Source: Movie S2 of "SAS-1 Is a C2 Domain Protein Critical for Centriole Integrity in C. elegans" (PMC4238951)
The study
The authors study sas-1, a locus found in a screen for parental-effect embryonic lethal mutations. They examine mutant embryos by live imaging, immunofluorescence and electron microscopy to test what the gene does for centrioles and spindles in the early embryo.

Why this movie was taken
It is part of the basic description of the mutant, to be compared with a wild-type movie (Movie S1). It shows one embryo from a sas-1(t1476) homozygous mutant worm. The allele is temperature-sensitive; the text describes these embryos from worms raised at 24°C, but the caption does not give the temperature. Label-free time-lapse DIC (transmitted light), single panel; there is no fluorescent marker. Recording begins at pronuclear appearance. One frame every 5 s, 424 frames, about 35 min; the printed clock (h:min:s, then frame number) counts from the start of the movie. The embryo is about 50 µm long; no scale bar.

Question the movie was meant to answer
How do spindle assembly and cell division proceed in an early sas-1(t1476) mutant embryo, and do they differ from wild type?

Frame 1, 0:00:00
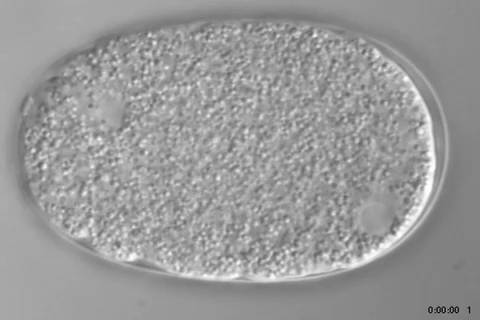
This is a one-cell *C. elegans* zygote before its pronuclei meet. DIC shows the nuclei as smooth areas among refractile yolk granules and other organelles. Two pronuclei lie far apart. The round one close to the cortex at one end is probably the sperm pronucleus, marking the future posterior, and the fainter one near the opposite end is probably the oocyte pronucleus. The granule-poor cytoplasm beside the presumed sperm pronucleus could hold centrosomes, but centrioles are too small to see here. The cell is still undivided within its eggshell, with only shallow indentations along part of its surface.

In wild type, the oocyte lacks centrioles and sperm supplies a pair. Each centriole recruits maternal pericentriolar material, giving two centrosomes whose microtubules bring the pronuclei together and build a bipolar spindle. Each also seeds a new centriole for the next cycle.

This embryo's sperm and egg both came from a mutant parent, so spindle shape becomes a readout. If paternal centrioles are sound but duplication fails, the first spindle should be bipolar and the next ones monopolar. If the inherited centrioles are themselves missing or defective, the first spindle could already be abnormal. Nothing yet distinguishes these possibilities.

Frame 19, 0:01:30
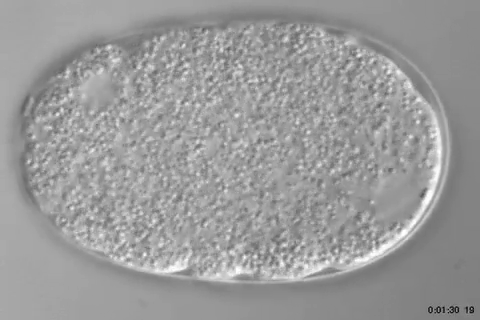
The zygote's actomyosin cortex is contracting while both pronuclei remain apart. A deep infolding forms beside the presumed posterior pole, shifts along the flank away from it by about 1:00, then largely relaxes; other folds come and go along both flanks, including one near the presumed oocyte pronucleus. In wild type, cues from the sperm centrosome help drive cortical flow toward the anterior, leaving the posterior smooth. The shifting fold fits such a flow, but these folds alone do not prove that polarity is established.

The clear area at the presumed sperm pronucleus widens and stays against the cortex. The nucleus is probably swelling as it imports protein, though granule-free cytoplasm or a focus shift may add to it. Faint streaks among nearby granules could be microtubule-aligned, but no distinct aster is visible. The other pronucleus shifts slightly toward the nearby cortex, so no migration toward its partner is evident. Centriole integrity remains unresolved.

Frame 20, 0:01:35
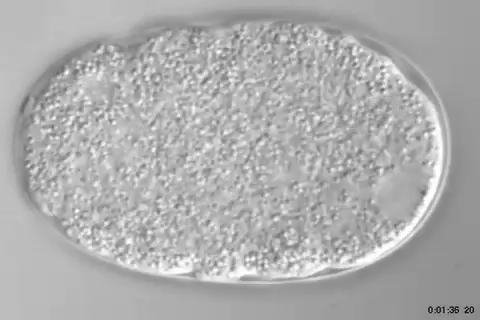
The zygote is still in the same contractile phase, with both pronuclei at opposite ends and the cell undivided, so these 5 s bring no new step toward pronuclear meeting. The cortex keeps ruffling: the fold on the flank nearer the presumed sperm pronucleus looks a little shallower, while a notch persists on the opposite flank beside the presumed oocyte pronucleus. Small, short-lived changes like these fit actomyosin patches that contract and relax locally, but one interval is too brief to show a net direction of flow.

The presumed sperm pronucleus remains against the posterior cortex at about the same size, with a slightly crisper edge, while the presumed oocyte pronucleus looks fainter. Illumination steps up at this moment and the granule texture changes across the whole cell, so the focal depth has probably shifted as well; the fading is not evidence that the nucleus moved or that its envelope changed. No aster can be made out, and the state of the centrioles is still open.

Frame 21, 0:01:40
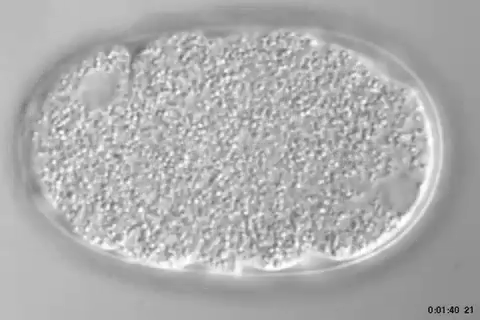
The zygote is still in its contractile, pre-meeting phase, and the abrupt changes are mostly a new focal plane, since granule texture and the eggshell edge change together within 5 s. The plane now passes through the presumed oocyte pronucleus, which appears as a round, sharply bounded, granule-free nucleus still near the anterior cortex. Its earlier fading therefore probably reflected depth, and its envelope looks intact. The presumed sperm pronucleus remains against the posterior cortex; its blurred border probably means it lies at a different depth, not that its envelope is breaking down.

A narrow, deep cleft now cuts in beside the oocyte pronucleus, where a notch had persisted. Actomyosin contraction probably formed it, but the refocus prevents judging how much it deepened just now. The cortex at the posterior pole remains comparatively smooth, which is compatible with polarization but does not prove it. Centrosome function remains untested.

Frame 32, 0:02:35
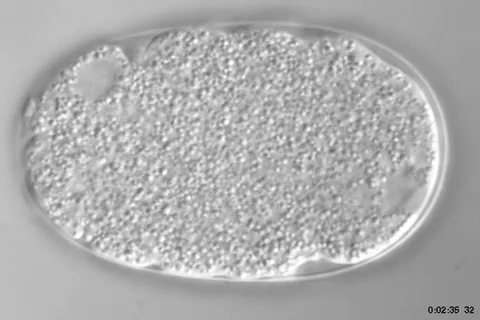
The zygote is still ruffling its cortex before pronuclear migration, and local contractions are relaxing in some places while building in others. The narrow cleft beside the oocyte pronucleus opens into a broad notch. On the flank near the sperm pronucleus, a shallow gap becomes a steeper, more compact fold without clear net travel. This probably reflects actomyosin patches turning over, while the posterior pole stays smooth.

The oocyte pronucleus remains round and sharply bounded, pressed near the anterior cortex, so it has not begun moving toward its partner. A small body between cortex and eggshell at that end, in place since the start and back in view at this depth, is probably a polar body, which supports calling the end anterior.

The sperm pronucleus stays at the posterior cortex, its border varying with focus. A granule-poor patch just anterior to it could be centrosomal cytoplasm, but no radial aster is clear. Wild-type pronuclei also stay apart at this stage, so nothing yet points to a centriole defect.

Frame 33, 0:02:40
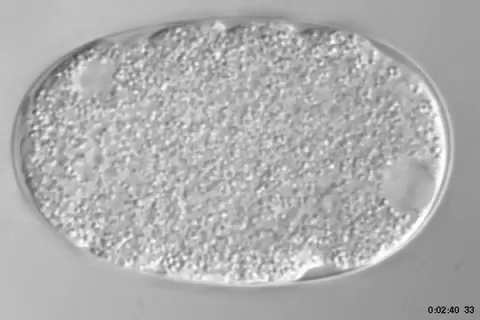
The zygote is still waiting for pronuclear migration. A focal shift, seen in the simultaneous change of granule texture and eggshell edge, now gives the clearest view of the sperm pronucleus. The granule-free region containing it is broad and rounded, about 6 µm across, and abuts the posterior cortex. This supports the earlier idea that its blurred border reflected depth rather than envelope breakdown, and its apparent enlargement is not 5 s of growth.

A faint curved boundary crosses this region, so it may hold the pronucleus plus adjoining granule-free cytoplasm, possibly centrosomal, rather than nucleus alone. The granule-poor patch just anterior to it is no longer distinct, which weakens its reading as a centrosome. No radial aster is visible.

The oocyte pronucleus stays near the anterior cortex. The fold on the flank near the sperm pronucleus persists, while the notch beside the oocyte pronucleus looks shallower, from relaxation or the new depth. Centriole function remains untested.

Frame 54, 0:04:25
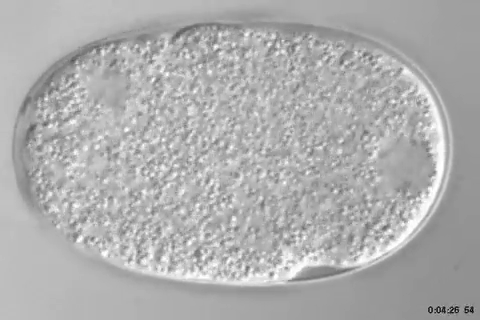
The zygote now shows directed cortical movement, and the oocyte pronucleus has begun to leave the cortex. On the flank opposite the persistent notch, a fold travels about 6 µm from the posterior toward the middle between roughly 3:00 and 4:10, leaving smoother cortex behind, then flattens. This roughly 5 µm/min drift strengthens the case for anterior-directed actomyosin flow. The opposite notch widens slightly with little net travel, while the cleft beside the oocyte pronucleus relaxes.

The oocyte pronucleus stays nearly still until about 3:50, then moves about 2 µm inward. In wild type, early migration is slow and can be carried by cytoplasmic flow before dynein pulls along sperm-aster microtubules, so this movement does not yet prove a working aster. The sperm pronucleus shifts about 2 µm along the posterior cortex toward the pole tip.

Sperm centrosomes normally trigger the flow, so some cue is probably present, but centriole number and integrity remain unknown.

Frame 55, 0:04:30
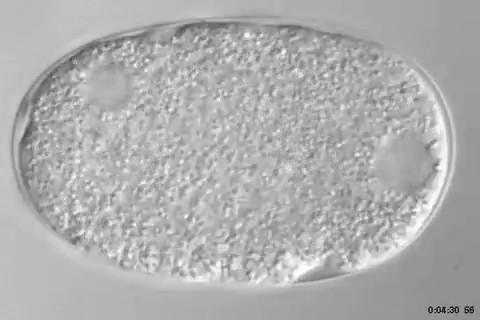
The zygote makes no clear biological step in these 5 s. Granule texture and the eggshell edge change together across the whole embryo, so most of the difference is another shift in focus. The new plane cuts both pronuclei more cleanly. The oocyte pronucleus is round, about 5 µm across, and in essentially the same place, set off the anterior cortex with granules around it, which fits its having recently left the cortex.

The sperm pronucleus lies in a smooth area about 6–7 µm wide, still close to the posterior cortex with only a thin, uneven rim of granules between. Its sharper outline argues against envelope breakdown, but this area may still include some granule-free centrosomal cytoplasm.

The remaining notch looks partly filled on its posterior side, through either cortical relaxation or the new depth. No radial aster stands out, and small centrosomes could be missed here, so centriole function remains untested.

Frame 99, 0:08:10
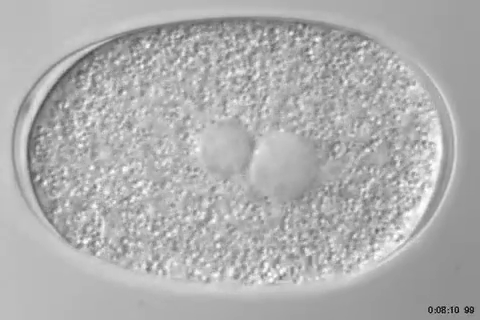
The embryo's pronuclei have migrated together and met, and the pair is now moving toward the cell centre. The sperm pronucleus leaves the posterior cortex at about 5:40 and covers about 9 µm by 7:00. The oocyte pronucleus creeps until about 6:20, then covers roughly 10 µm in 40 s, fastest at 6:45–7:00, and the two touch by about 7:15–7:35. The pair then drifts about 1–2 µm anteriorly. In wild type, slow migration also gives way to a fast phase in which the sperm aster complex pulls in the oocyte pronucleus [PMC5838244], so this embryo probably has at least one working microtubule-organizing center. Migration does not reveal whether there are two, or whether they contain intact centrioles.

Shallow opposing notches at 5:05 could be a weak pseudocleavage; the cortex then smooths.

The smooth posterior region travels as one sharp disc about 7–8 µm wide, so it was mostly nucleus rather than centrosomal cytoplasm. It looks larger than the oocyte pronucleus, possibly because of focal depth. A faint granule-poor patch behind it could be centrosomal, but no paired asters are clear. Both envelopes appear intact, so spindle shape remains the test.

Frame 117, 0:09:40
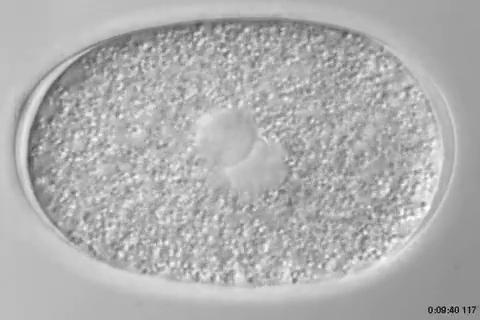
The joined pronuclei are being centred and pressed together as the zygote approaches mitosis. From about 8:40 the sperm pronucleus advances roughly 3 µm anteriorly, while the oocyte pronucleus stays near mid-length and shifts about 1 µm sideways. Their contact broadens from a narrow junction into a wide curved interface, and the sperm pronucleus loses its round outline. Its smaller profile by 9:40 could also reflect overlap in depth.

The line joining the pronuclei swings by about 30–35°, from nearly parallel to the long axis to about 50° from it. In wild type, dynein pulling on microtubules from two centrosomes centres the complex and rotates it so that the centrosomes align with the long axis. This tilt could be an early part of that rotation, or simply the nuclei sliding around each other; one aster might also do some of this.

The granule-poor patch behind the sperm pronucleus does not stay with it, weakening its reading as a centrosome. The boundary between the nuclei persists, so envelope breakdown is not evident, and no spindle has formed.

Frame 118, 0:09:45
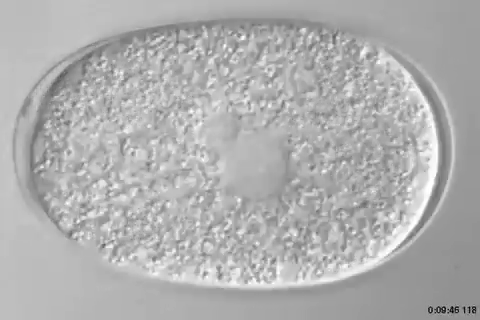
The zygote still holds its two joined pronuclei near mid-length and takes no clear new step toward mitosis. Granule texture and the eggshell edge change together in 5 s, so this is mainly a new focal plane, and it shows how the pair is arranged in depth. The sperm pronucleus is again a broad, nearly round disc about 7–8 µm wide, while the oocyte pronucleus shows only a smaller cap on its anterior side. The two therefore probably overlap obliquely in depth. This corrects the last note: the sperm pronucleus's smaller, non-round profile was largely a matter of depth. The line joining the nuclei still lies about 45° from the long axis in this plane, so the pair has probably turned for real.

The curved boundary between the nuclei is now hard to trace. Envelope breakdown could cause that, but an oblique, blurred view is enough to explain it, and the sperm pronucleus still excludes granules along a fairly distinct edge. No paired asters or spindle can be seen, so centrosome number remains unknown.

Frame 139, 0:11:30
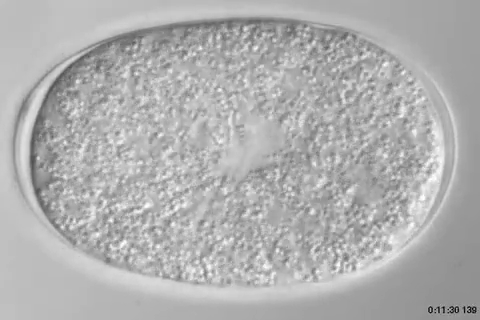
The zygote has probably entered mitosis, with its pronuclei giving way to a small, irregular spindle region. At 10:00 two nuclear profiles and a sharp boundary between them are still visible, so the boundary's loss at 9:45 was blur or depth. By about 10:40 the boundary is gone and the outline has become angular; by 11:10 granules encroach on a smaller, ragged clear zone. This sequence fits envelope breakdown, though focus also drifts.

At 11:30 the clear zone is a roughly triangular patch crossed by streaks, probably microtubule bundles or chromosomes. Granules also line up in rows running from near it toward the anterior flank, which fits microtubules radiating from at least one organizing center.

In wild type, two clear centrosomal areas would flank the spindle along the long axis. No such pair is evident here, and a granule-poor patch nearer the posterior is too inconstant to call an aster. A monopolar or disorganized spindle is therefore plausible, but a bipolar one that is tilted or still assembling remains possible.

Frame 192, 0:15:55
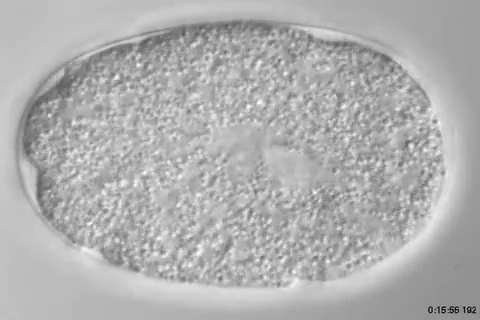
The zygote fails to build a bipolar spindle and instead arranges its cytoplasm around what looks like a single organizing center. By about 13:00 the clear zone is drawn out toward the posterior, and granules radiate in rows from a smaller clear patch at its anterior side. From 13:40 this patch is a rounded, aster-like area 6–7 µm across. It drifts about 3 µm anteriorly, and a smoother area remains attached behind it. No comparable second aster appears, poles do not separate, and no midzone is evident. This strengthens the monopolar reading from 11:30, although a second pole hidden in depth remains possible.

The cortex begins to contract at 13:40. By 15:55 indentations crowd the anterior and dot the flanks, but none deepens into a cleavage furrow. In wild type, mitotic exit raises contractility while a bipolar spindle positions the furrow, so this embryo is probably exiting mitosis without that bipolar guidance. The smooth posterior area now has a sharper edge and may be a re-forming nucleus.

A first-division defect suggests that the sperm-derived centrioles are too few or faulty, rather than only that duplication fails in the zygote, but DIC cannot show them.

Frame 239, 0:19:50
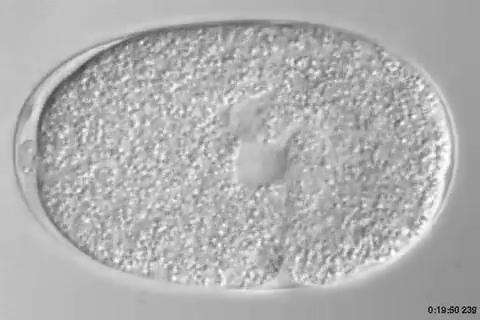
The zygote is exiting mitosis with a lopsided attempt at cytokinesis. A notch that was only a dimple on one flank at 15:55 steepens from about 16:35 and extends into a membrane line by about 17:50, reaching the nuclear region, and still spans 12–15 µm at 19:50. Its base slides about 8 µm anteriorly by 18:50, then about 5 µm back, so the oblique line becomes nearly transverse. The opposite flank makes only shallow, shifting indentations, so the cell has not visibly divided. A single aster, or residual spindle signals, could position such an unbalanced furrow. In wild type, asters and midzone together guide ingression.

Meanwhile a nucleus is probably re-forming beside the furrow tip: a sharp-edged, granule-free body about 6 µm wide. A less defined clear patch next to it could be a second nucleus or centrosomal cytoplasm. Both stay near mid-cell, without two separated daughter nuclei. That supports failed chromosome segregation and the monopolar reading, though DIC cannot show chromosomes or centrioles.

The anterior cortex smooths and draws away from the eggshell.

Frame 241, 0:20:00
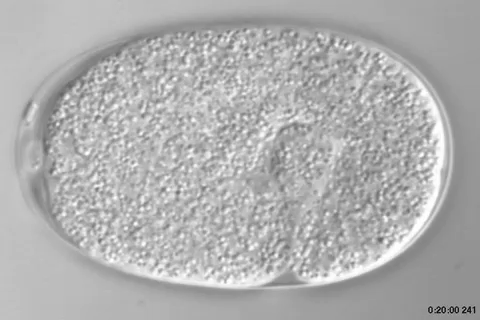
The embryo is still in its lopsided cytokinesis. Granule texture and the eggshell edge change together at each 5 s step, so these are mostly successive focal depths rather than rapid movements. They suggest that the ingressing membrane is a curved sheet. At 19:55 a faint line also runs in from the opposite flank toward the nuclear region, roughly in line with the furrow. The partition may therefore be more complete at some depths than my last note allowed, though closure is not shown.

In that plane the less defined clear patch becomes an irregular area about 10 µm long. It and the compact nucleus-like body both lie anterior to the partition, with no comparable nucleus behind it. This favours cutting of cytoplasm without chromosome segregation, although part of the patch may be centrosomal cytoplasm.

By 20:00 both bodies are largely out of focus. A curved edge encloses a granule-filled lobe beside the furrow, probably cytoplasm wrapped by folded membrane rather than a nucleus. The furrow's wider mouth could also reflect depth.

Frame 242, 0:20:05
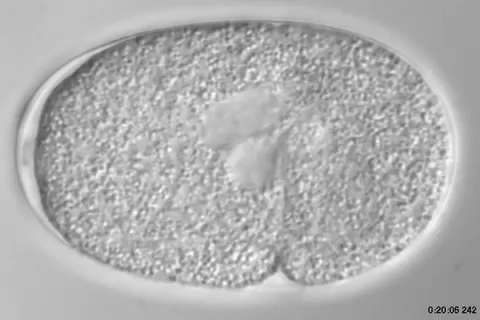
The embryo remains in its lopsided cytokinesis, and the abrupt change is another focal plane, since granule texture and the eggshell edge change together. This depth gives the clearest view yet of two nucleus-like bodies anterior to the partition: an irregular one about 9 × 6 µm and a smaller one about 6 µm across, separated by a thin boundary and pressed close to the furrow membrane. Both exclude granules along fairly sharp edges, so the larger is now better read as a second nucleus than as centrosomal cytoplasm.

In wild type, each daughter gets one nucleus. Two unequal nuclei on the same side fit chromosomes that a monopolar spindle failed to separate, with envelopes probably re-forming around separate groups, perhaps unmixed maternal and paternal sets.

The membrane line runs about 15–17 µm from its notch past the smaller nucleus, but no matching furrow is clear on the opposite flank, so closure remains unproven.

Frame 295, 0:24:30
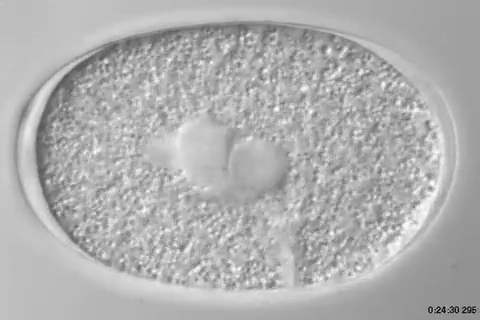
The embryo nearly completes an unequal cytokinesis, then probably loses the partition again. A second furrow forms on the opposite flank by 20:50, and by 22:20 a membrane spans the whole visible width, so the cut was more complete than the one-sided furrow I described. Both nuclei lie anterior to it, and no nucleus is evident behind it. The younger furrow retreats first: its notch flattens at about 22:40–23:05 and the membrane on that side fades by 23:35. The rest shortens toward the older furrow, and by 24:30 only a short segment remains. Focus may contribute, but this gradual, one-sided retreat favours furrow regression. In wild type, the spindle midzone helps complete cytokinesis; its probable absence here could explain the failure.

The nuclei move about 6 µm anteriorly by 22:20, stay there until about 23:00, then return about 5 µm as the partition fades, perhaps carried by cytoplasmic flow. They become smoother and rounder, with a sharp boundary between them, consistent with interphase nuclei growing inside intact envelopes. A granule-poor patch beside the anterior nucleus could be centrosomal, but no aster is clear.

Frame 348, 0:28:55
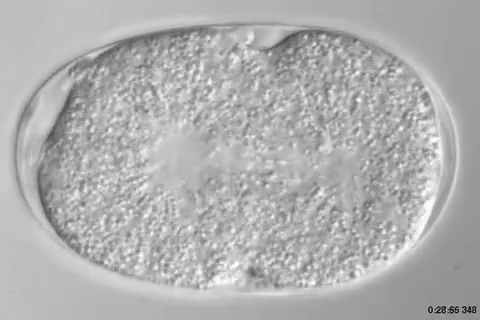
The embryo enters a second mitosis, still as one cell, and this time builds what looks like a bipolar spindle. The remnant of the old partition disappears by about 26:00, supporting furrow regression. The boundary between the two nuclei also blurs and their joint outline turns angular, so their envelopes probably break down between about 25:15 and 26:00. At first a third corner of the clear zone points toward one flank; it fades by about 27:00 without forming an aster, so a brief third pole is possible but does not last. The zone stretches along the long axis, from about 14 µm at 26:40 to 24 µm at 28:55. Granule-poor areas lie at both ends, joined by a streaked bridge, as expected of anaphase asters moving apart. The posterior one looks smaller and flattened, as in a wild-type first division, which hints at retained polarity.

Opposing notches now form near mid-cell, and the anterior cortex pulls away from the eggshell, so cytokinesis is starting.

When duplication fails only in the zygote, two sound sperm centrioles give a bipolar first spindle and monopolar ones next [PMC4777132]. The reverse order here matches embryos fertilized by sperm with a single centriole [PMC10158834]. Sperm probably delivered only one functional centrosome-forming unit, whether the other was lost or never made in the male germ line, though DIC cannot show whether both poles contain centrioles.

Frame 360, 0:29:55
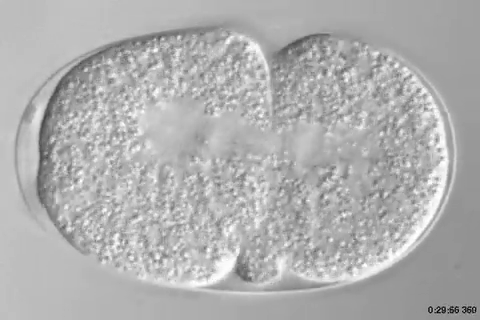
The embryo is now dividing in two from both flanks, guided by a spindle that appears to have separated its chromosomes. From about 29:05 the furrow on one flank cuts in roughly 8–10 µm within a minute, straight toward the streaked bridge between the asters. The opposite furrow advances less directly and pinches a granule-filled lobe about 5 µm wide at its mouth, probably excess cortex squeezed out by actomyosin contraction. A clear bridge still crosses the division plane, so closure is not shown.

A smooth patch emerges on each side of the furrow, inside the two asters. These are probably chromosome sets starting to rebuild nuclei, and they strengthen the bipolar reading, unlike the first attempt, which left both nuclei on one side. Bright streaks between them at 29:25–29:35 fit aligned midzone microtubules.

The anterior cell is becoming the larger one and the anterior aster remains bigger, which resembles wild-type asymmetry and supports retained polarity. The anterior cortex also smooths.

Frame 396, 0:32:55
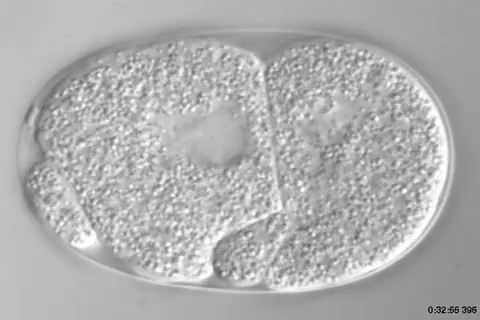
The embryo has probably completed its first lasting cytokinesis, leaving a nucleus on each side. The straight furrow crosses the former spindle bridge by about 30:55, and by 31:55 the partition continues obliquely to the opposite flank. It stays sharp through 32:55, unlike the partition that regressed around two unsegregated nuclei, although final abscission cannot be seen. The granule-filled lobe now lies behind this membrane, so it is probably posterior-cell cytoplasm rather than merely excess cortex, with a fold partly setting it apart.

Rounded nuclei re-form next to the partition by 30:55, supporting successful chromosome separation. The anterior one swells to about 7 µm, probably by nuclear import, and its clear anterior extension may be centrosomal cytoplasm. The posterior one loses its outline after 31:55, probably by leaving focus; early mitotic entry seems unlikely.

From 30:55 the anterior cell pushes a granule-filled bleb into the gap beneath the eggshell. It grows to about 11 µm long, suggesting cytoplasmic pressure against weakened or contracting cortex.

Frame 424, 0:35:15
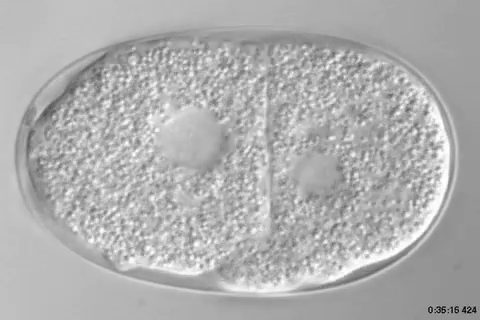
The embryo holds its division and is now a two-cell embryo in interphase, with one nucleus visible in each cell. The anterior nucleus rounds up to about 8 µm and moves roughly 3 µm away from the partition. A posterior nucleus about 5 µm wide appears at 34:30, when the focal plane shifts, and sharpens by 35:15. This supports the earlier idea that it had left focus, though depth may exaggerate its smaller size.

The partition straightens to nearly transverse, probably as the two cells balance cortical tension. The anterior bleb is mostly reabsorbed by 33:40, before the refocus, so its cytoplasm probably rejoined the cell as the cortex recovered. A line crosses the base of the granule-filled lobe at 34:05 but is lost at the new depth, where lobe and posterior cytoplasm look continuous, favouring a fold.

The sequence still fits one functional paternal centrosome-forming unit. The movie ends before either cell builds a spindle, so whether both inherited working centrioles remains unknown.

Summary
Sperm normally supplies the centrioles that organize two centrosomes, whose microtubules unite the pronuclei, build a bipolar spindle and help place the furrow. Here the cortex ruffles, with anterior-directed drift at 3:00–4:10, and the pronuclei meet by about 7:15–7:35, so some microtubule-organizing activity is probably present. The envelopes probably break down around 10:40. One aster-like area then dominates (about 13:00–15:55), without pole separation. A lopsided furrow cuts in from about 16:35 and spans the visible width by 22:20, leaving two unequal nuclei on its anterior side, a failed segregation. This partition regresses between about 22:40 and 26:00.

The still-single cell re-enters mitosis at about 25:15–26:00 and builds an apparently bipolar spindle, which elongates to 28:55. Furrows from both flanks then divide it, with rounded nuclei on each side by 30:55. At 35:15 it is a two-cell embryo in interphase, about one cell cycle late.

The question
Largely answered for this embryo. The first spindle appears monopolar: 13:00–15:55 show one aster-like area, and 20:05 shows both nuclei anterior to the furrow. Cytokinesis then fails (22:40–26:00). The second spindle appears bipolar (26:40–28:55), after a third corner that fades by about 27:00, and division holds through 35:15. In wild-type Movie S1 the first spindle is already bipolar, its furrow starts about 3 minutes after envelope breakdown, and the first division holds. Here the first furrow comes about 6 minutes after breakdown, but the second only about 2–3.

The order argues against a failure of duplication in the zygote alone, which gives bipolar first and monopolar next [PMC4777132]. It matches embryos fertilized by sperm with a single centriole [PMC10158834], and fits one functional paternal centrosome-forming unit that later duplicated or split. In Movie S6 a mutant oocyte fertilized by control sperm makes a bipolar first spindle and divides, which also points to the sperm contribution. DIC cannot show whether the missing unit was never made in the male germ line or was made and lost. One embryo gives no frequency, and other mutant embryos are monopolar (Movie S3) or tripolar (Movie S4) in the second cycle.

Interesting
1. The first furrow spans the cell without evident segregation, then regresses from its younger side. One aster may position a furrow, while a missing midzone leaves it unstable. The regression is fairly certain; the cause is a guess. Test: image tubulin, centralspindlin and myosin together.

2. Mitotic entries come about 15 minutes apart despite the failed division, close to the spacing between the zygote and its anterior daughter in Movie S1. The second division gives a larger anterior cell, with a smaller, flattened posterior aster. The cell-cycle oscillator and polarity may therefore persist independently of division. Timing is moderately certain, polarity less so. Test: time entries with histone and tubulin reporters, and follow PAR-2 and PAR-6.

3. Two unequal nuclei re-form side by side, then apparently share one spindle. They could be unmixed parental sets, but mutant embryos in Movies S3 and S4 re-form three or more nuclei, so envelopes may simply close around scattered chromosome groups. If all chromosomes replicated again, the daughters could be tetraploid. Two nuclei are clear at 20:05; their contents are a guess. Test: mate males carrying labelled histone to unlabelled mutants, or mark parental chromosomes, and measure DNA content in the daughters. Paternal sas-1 genotype should be controlled.

